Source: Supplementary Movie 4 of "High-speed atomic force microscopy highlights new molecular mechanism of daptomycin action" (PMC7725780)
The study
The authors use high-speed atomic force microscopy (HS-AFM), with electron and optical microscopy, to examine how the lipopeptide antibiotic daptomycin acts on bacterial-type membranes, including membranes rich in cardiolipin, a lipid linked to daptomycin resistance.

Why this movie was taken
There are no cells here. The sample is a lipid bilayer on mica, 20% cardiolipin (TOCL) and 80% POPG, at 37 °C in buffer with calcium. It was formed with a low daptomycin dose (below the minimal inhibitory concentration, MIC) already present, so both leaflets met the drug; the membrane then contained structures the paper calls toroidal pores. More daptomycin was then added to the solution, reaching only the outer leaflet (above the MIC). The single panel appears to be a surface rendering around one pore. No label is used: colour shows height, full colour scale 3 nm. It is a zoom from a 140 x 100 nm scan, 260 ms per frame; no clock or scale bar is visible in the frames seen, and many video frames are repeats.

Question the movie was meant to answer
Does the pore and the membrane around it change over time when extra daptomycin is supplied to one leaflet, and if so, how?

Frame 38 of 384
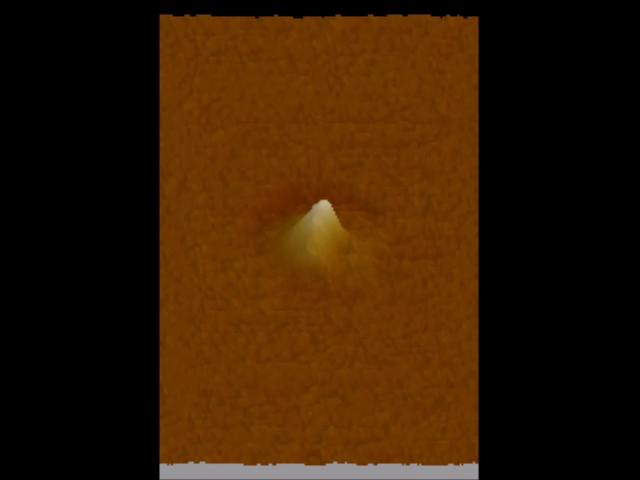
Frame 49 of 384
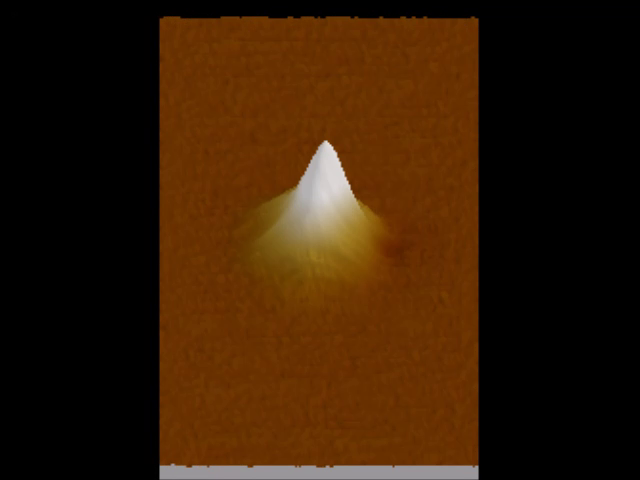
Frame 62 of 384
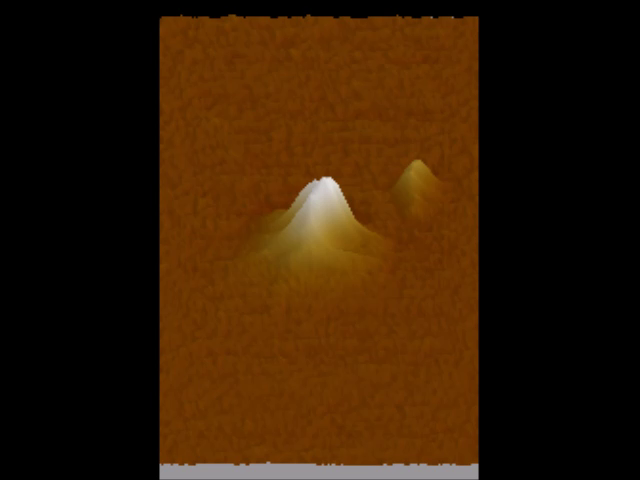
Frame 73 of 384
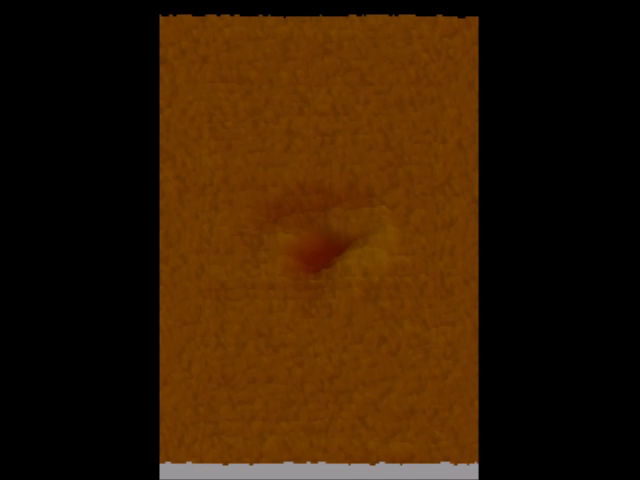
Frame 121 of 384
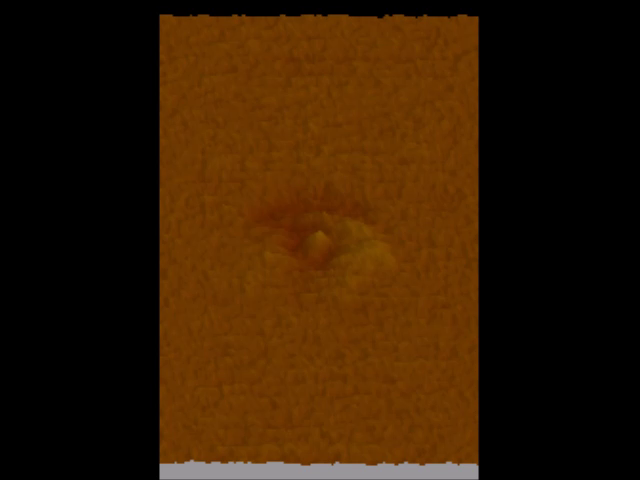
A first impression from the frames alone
A separate protrusion appears for one scan as the first one shrinks: possible ejected drug–lipid material. Seen: at 1.30 s a narrow second protrusion stands on bilayer that was flat at 1.04 s, with flat membrane between it and the pore. It appears in the scan where the pore protrusion loses height, and is gone at 1.56 s without a pit or residue. The authors' caption reads this as ejection. Inference: a cluster may be released by the pore and held briefly at the surface before leaving. If the volume lost by the first roughly equals that gained by the second, transfer is much more likely than independent arrival. No bridge or intermediate position is seen, and only one event is recorded.

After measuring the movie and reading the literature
A brief bump beside a drug pore
In one event, as material heaped on a daptomycin pore began to shrink, a small bump appeared a few nanometres away for a single scan, as the authors themselves report; it holds roughly one-seventh of the volume the heap lost, which fits ejection but does not prove it.

Daptomycin pores in a cardiolipin-rich bilayer pile up material when more drug is added from above, then empty. The reader noticed that, as one heap shrank, a small separate bump stood beside the pore for one scan.

What cannot be tested comes first. This is one bump in one of eight scans, from one heap cycle; the file merely loops it four times. No other movie shows this sample, the further heaps in Fig. 7e are cropped too tightly to show a bump at this distance, and nothing identifies the material.

The bump itself is real in the images. Its signal reaches 27 background standard deviations at 1.30 s and no more than 3.7 in the other seven scans, with no clear pit left. It spans about 3-6 scan lines, so it is not a one-line glitch.

The reader proposed a volume balance. I fitted the tilted rendering, since raw heights are not public. The heap lost about half its volume between 1.04 and 1.30 s, and the bump holds 12-16% of that loss. On synthetic images the fit recovered known ratios from 0.15 to 1.6 within about 10%, though under the same shape model. So the equality that would have favoured transfer is absent, and the excess that would have refuted it is absent too. The heap could have supplied the bump; most of the lost material goes unseen.

'Held briefly' is also weaker than it sounds: the tip crossed bump and heap about 8-17 ms apart (inferred). The bump is shown to last a few lines, and could have lasted up to nearly two scan periods.

I favour a piece of the heap coming off, spontaneously or pushed by the tip (about 0.45). Timing, closeness and a heap that looks altered during the scan fit this. An unrelated drug cluster is possible (0.25), although oligomers seen elsewhere diffuse too fast to look still. A transient double tip (0.2) is not excluded: the taller heap had no copy, and the bump is narrower than the heap top in its own scan and lacks its double ridge, but its width is close to that of the previous heap top.

The paper already reports the essential part: its text, Fig. 7d and the movie legend point to the material at 1.30 s and argue for ejection; the Discussion and Fig. 8 draw drug-rich particles leaving geyser-like pores. What is added is a rough volume ratio and a caution that one event cannot settle origin.

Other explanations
1. Independent arrival of a daptomycin oligomer or aggregate, about 0.25. For: extra drug is in the buffer; on POPG at sub-MIC, particles cover about 4% of the surface. Against: those diffuse at a few square micrometres per second and would not hold still for 3-6 lines; no other such bump at this position in 7 of 7 other scans; coincidence with collapse unexplained. 2. Double-tip ghost, about 0.2: material picked up by the tip gives a shorter second apex that images only the top of the tallest feature. For: a small bump at an offset, seen only with a tall feature; one tip change between scans suffices; no tall feature follows that could reveal it. Against: the taller heap at 1.04 s has no copy; the bump is narrower than the heap top in the same scan (23/33/37 px against 34/45/50 px at 8/16/20 px below apex) and lacks its double ridge; but its widths are closer to those of the previous heap top (19/28/32 px), and a sharper second apex could narrow a copy, so this test is not decisive. 3. Single-line glitch or line-fit artefact, about 0.05: bump spans 3-6 lines and is smooth. 4. Separate local hump of the membrane, about 0.05.

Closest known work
Nearest, opened: PMC7725780, the source paper: same event, place, time and interpretation. Left as new: only a rough volume ratio for one event. The 2014 lipid-extraction study it cites (70% DOPC membranes, optical microscopy) was not found by search and not opened. PMC9702088 (opened by passages): review of daptomycin and lipid shedding by bacteria; same idea of lipid loss, but a cellular response, not one pore. PMC12129450 (opened by passages): daptomycin-PG complex; no pore ejection in those passages. PMC10672887 (opened by passages): AFM of another peptide; only one methods passage matched the search words. PMC5845577 and PMC8226217: abstracts only, phospholipid release by bacteria.

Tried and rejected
Counting four repeats: rejected, exact 96-frame loop. First volume fit barely moved from its starting values: discarded, replaced by four starts with larger steps and checked on synthetic images. Permanent double tip: rejected, the taller heap has no copy; a transient one is not rejected. Other three movies as controls: different membrane and conditions. Volume equality as proof of transfer: came out negative.

